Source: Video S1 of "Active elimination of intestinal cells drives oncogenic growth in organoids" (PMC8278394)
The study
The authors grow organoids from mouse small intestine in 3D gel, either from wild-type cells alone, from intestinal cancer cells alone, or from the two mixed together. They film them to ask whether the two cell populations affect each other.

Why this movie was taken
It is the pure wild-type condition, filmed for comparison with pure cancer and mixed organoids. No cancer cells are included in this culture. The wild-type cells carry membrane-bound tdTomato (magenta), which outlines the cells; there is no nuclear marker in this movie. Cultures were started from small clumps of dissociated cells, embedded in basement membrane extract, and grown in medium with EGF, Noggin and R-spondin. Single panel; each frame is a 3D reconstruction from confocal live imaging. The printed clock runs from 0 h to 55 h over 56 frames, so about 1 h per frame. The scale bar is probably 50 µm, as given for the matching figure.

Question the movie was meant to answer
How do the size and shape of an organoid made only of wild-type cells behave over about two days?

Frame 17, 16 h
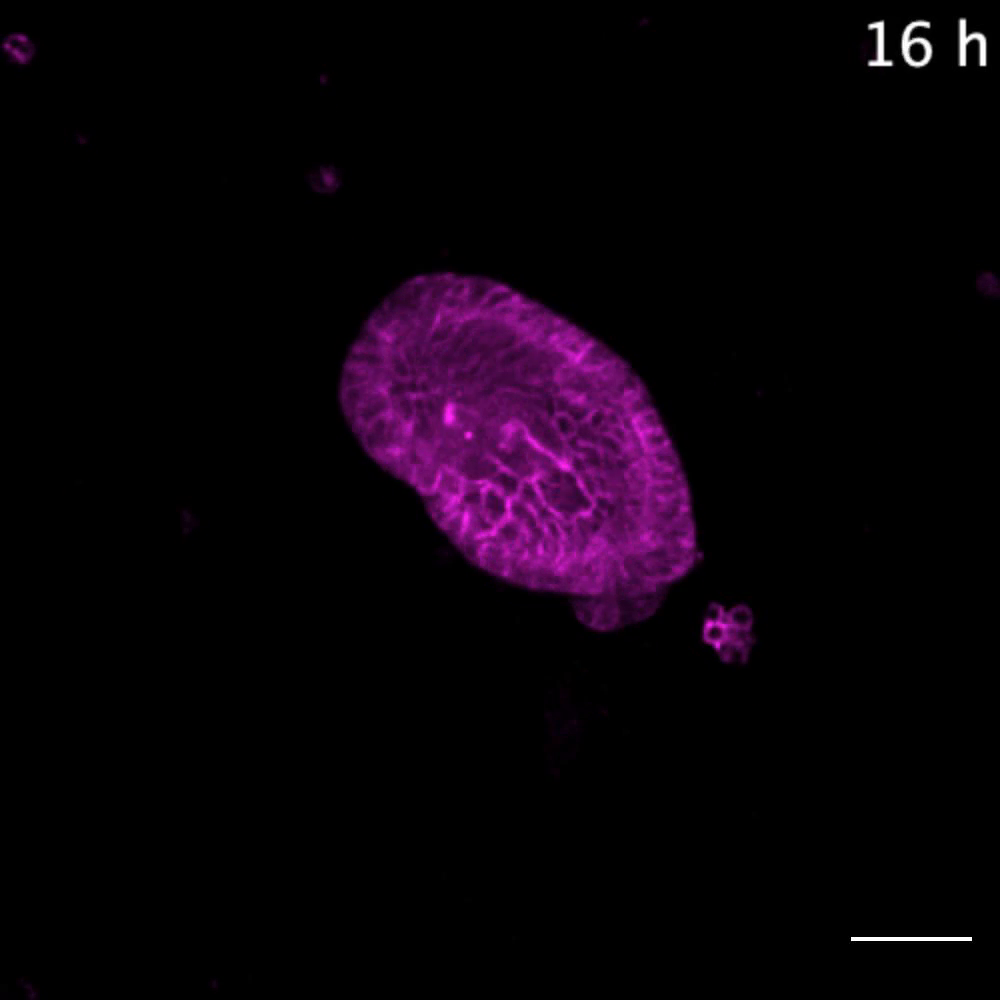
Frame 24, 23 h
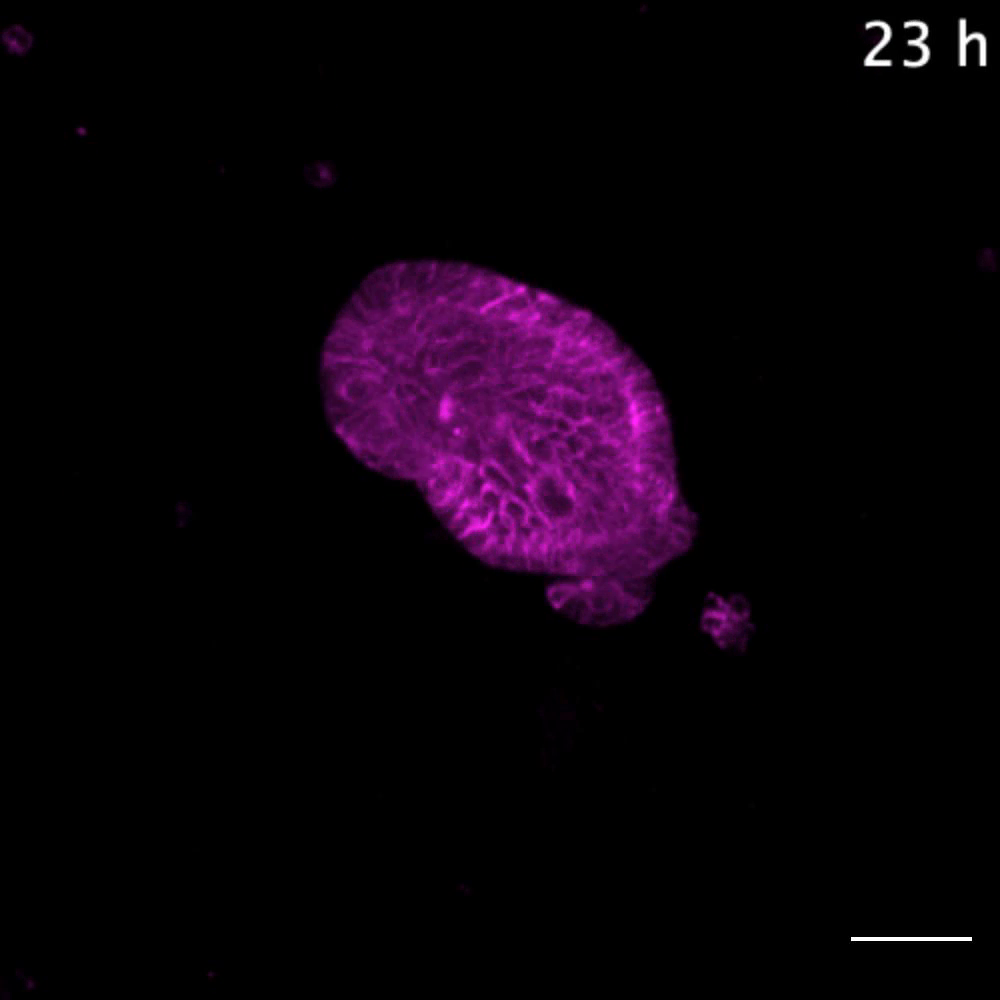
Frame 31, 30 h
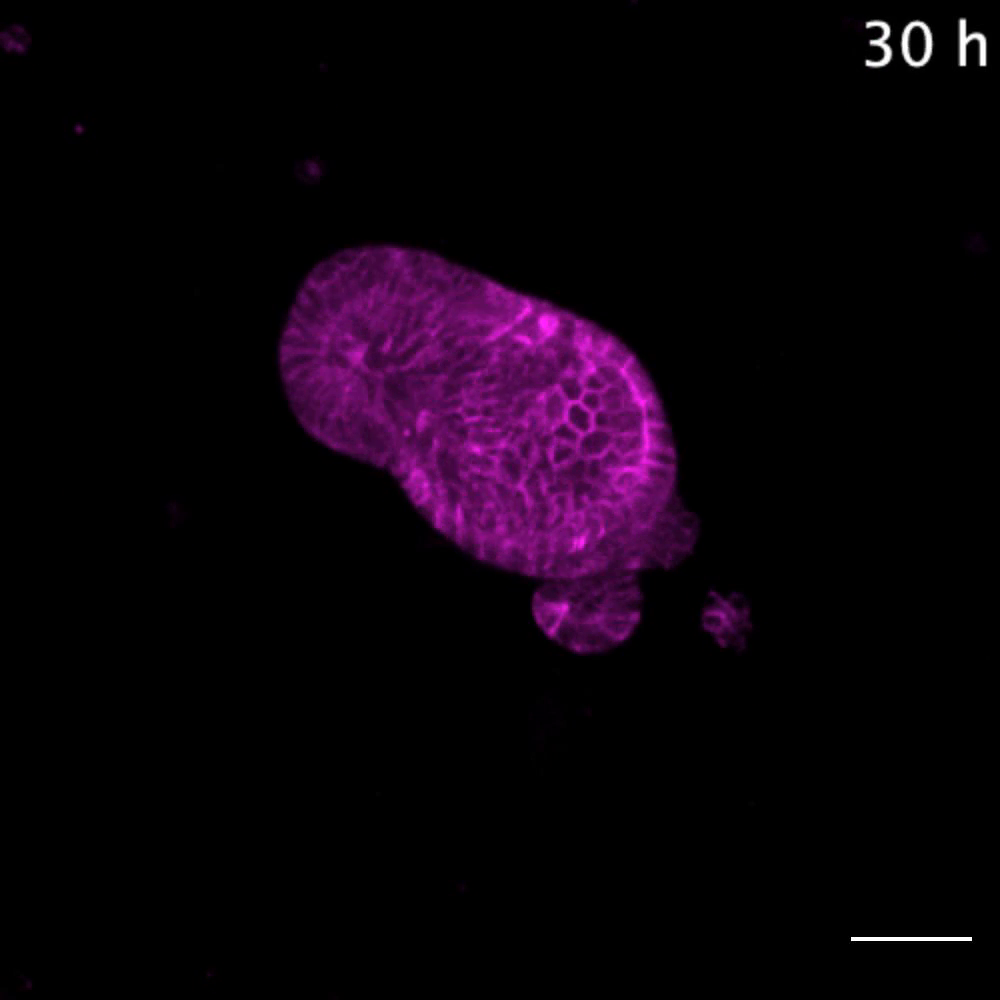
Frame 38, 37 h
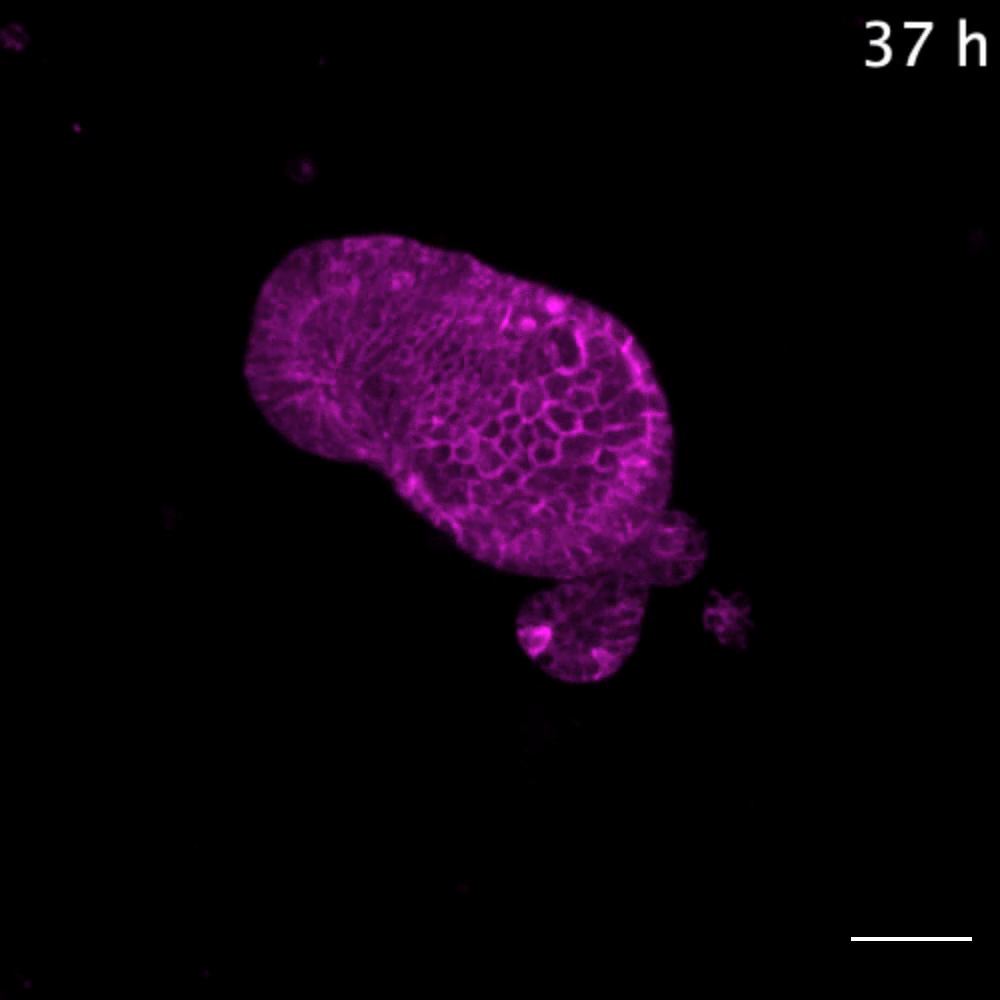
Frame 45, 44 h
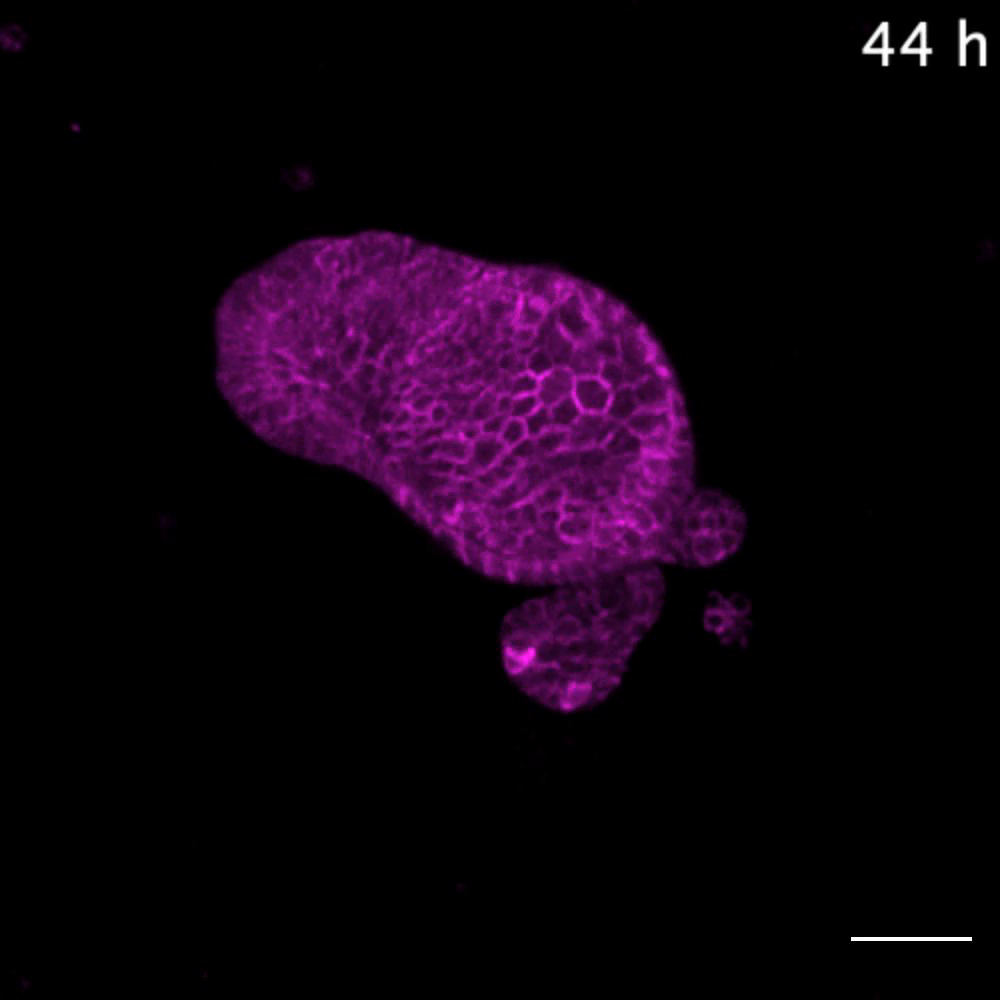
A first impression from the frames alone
Two neighbouring buds emerge from one cap and then grow very unequally. Seen: the narrow end starts as one dim cap. A lobe is distinct by 16 h and a second bulge appears beside it by 23 h. The first becomes a long hollow-looking sac, while the second stays a ball under 40 µm wide on a narrow neck. Established: crypts can split in two by fission, and organoids can also form buds independently. Inference: the pair may come from one crypt-like domain that split unequally, or from two separate stem-cell or Paneth foci. The persistent bright cells are seen only in the larger sibling.

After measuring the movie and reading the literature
Two neighbouring gut organoid buds start out unequal
In one mouse gut organoid, two buds emerge about seven hours apart from one end and finish very different in size, but most of the relative difference is already there when the second bud can first be measured, and their growth afterwards does not keep widening it.

What could not be tested comes first: this is one bud pair in one organoid, the only pure wild-type movie, with no lineage, stem-cell, Paneth or nuclear marker and no sections. The five other movies opened are mixed with cancer cells. Common origin and cause therefore stay undecided.

The pair itself is real. The narrow end begins as one dim cap. A lobe (A) stands out at 16 h, and a second bulge (B) appears on the right shoulder of the same cap at 23-24 h. The notch between them is under 2 µm and unsteady at frames 10-16, 5.5 µm at frame 24, pauses at 11-12 µm over frames 32-38 and reaches 37 µm at frame 56, nearly independently of threshold. By 55 h A is a hollow-looking sac, 116 by 61 µm, and B a ball, 46 by 40 µm (scale from the legend's 50 µm). Bright cells are conspicuous in A and weaker, though not absent, in B.

'Then grow very unequally' needs narrowing. A gains far more absolute area, but the A/B area ratio does not climb steadily: about 5 at frame 35, 3.1-3.3 near frame 50, 3.8-4.0 at the end. Averaged over frames 44-56 the two enlarge alike, 0.060 and 0.059 per hour, against 0.025 for the body. Several measurements speak against equal growth: B is faster at frames 38-50 (0.080 against 0.054), A is faster at frames 50-56 (0.075 against 0.043), and A lengthens twice as fast throughout. So most of the relative difference was present when B became measurable, but later growth is neither equal nor fixed. A seven-hour head start is not enough: at similar age A is 2.4 times larger. Early partial hiding of B may inflate the first ratios.

The notch forming within one cap and the meeting of the two bases favour off-centre branching, at about 50%. The delay, B's shoulder position, and the several unequal buds in this paper's other wild-type organoids keep independent foci at about 40%.

The source paper pictures both buds in Fig. 1D but plots only total wild-type surface; Fig. 2 and Figure S1 show other material. Unequal branching of crypts, in tissue and organoids, is published with better markers in PMC4922642. This is an ordinary event. What remains new is one size-ratio time course; optical sections and many tracked pairs would be needed before more could be said.

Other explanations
1. Two independent foci side by side, about 40%. For: the 7 h delay, B's shoulder position, and other pure wild-type organoids of this paper carrying several unequal buds. Against: both lie in one cap outline and their bases meet at the end. Not excluded.
2. Projection or depth as a full account, about 10%. For: both buds are partly hidden by the body early, so emergence times and early ratios may reflect visibility; the fall in the A/B ratio to f50 could be B clearing the body. Against: both keep enlarging and changing shape after f40.
3. Bleaching or dimming making B look small: unlikely; medians overlap and threshold has little effect.
4. Bright cells drive faster growth of A: untested. Mixed evidence: B grew proportionally faster in area at f38-50, A faster at f50-56 and in length throughout. Late swelling of A's lumen could contribute to the last phase (inference; the sac looks darker inside at f52-56).

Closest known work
Nearest: PMC4922642 (opened). Reports symmetric and asymmetric fission at similar frequency in tissue; shows fission in organoids including live imaging of a crypt base widening into two daughters; measures daughter-length ratios; Paneth mislocalisation makes fission more asymmetric. Same: one crypt-like end giving two, sometimes unequal, branches. Differs: it has Lgr5 and Paneth markers; the passages read give no growth rates of siblings. Left as new: only a time course of the size ratio of one unequal pair.
PMC11670417 (passages opened): WNT4 promotes symmetric fission in small intestinal organoids.
PMC13525618 (passages opened): wider, flatter parents give more asymmetric daughters; Paneth and Ki67 densities did not differ between siblings. Photopatterned gel.
PMC3804607 (passages opened): asymmetric budding in isolated colon crypts, the smaller daughter increasing as it matures. No live tracking.

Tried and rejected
Equal proportional growth of A and B, stated in my first draft, was tested on every frame and narrowed: the averages agree (f44-56: 0.060 v 0.059) but the two halves do not, and length growth differs. Head start as the whole cause of the gap: rejected, A is 2.4 times larger at equal age. Steadily widening ratio: rejected. Automatic splitting by morphological opening failed because the buds overlap the body; hand-placed cut lines with jitter used instead. A first script returned nothing. Shared cells at the notch could not be tracked: hourly projections, no nuclei.

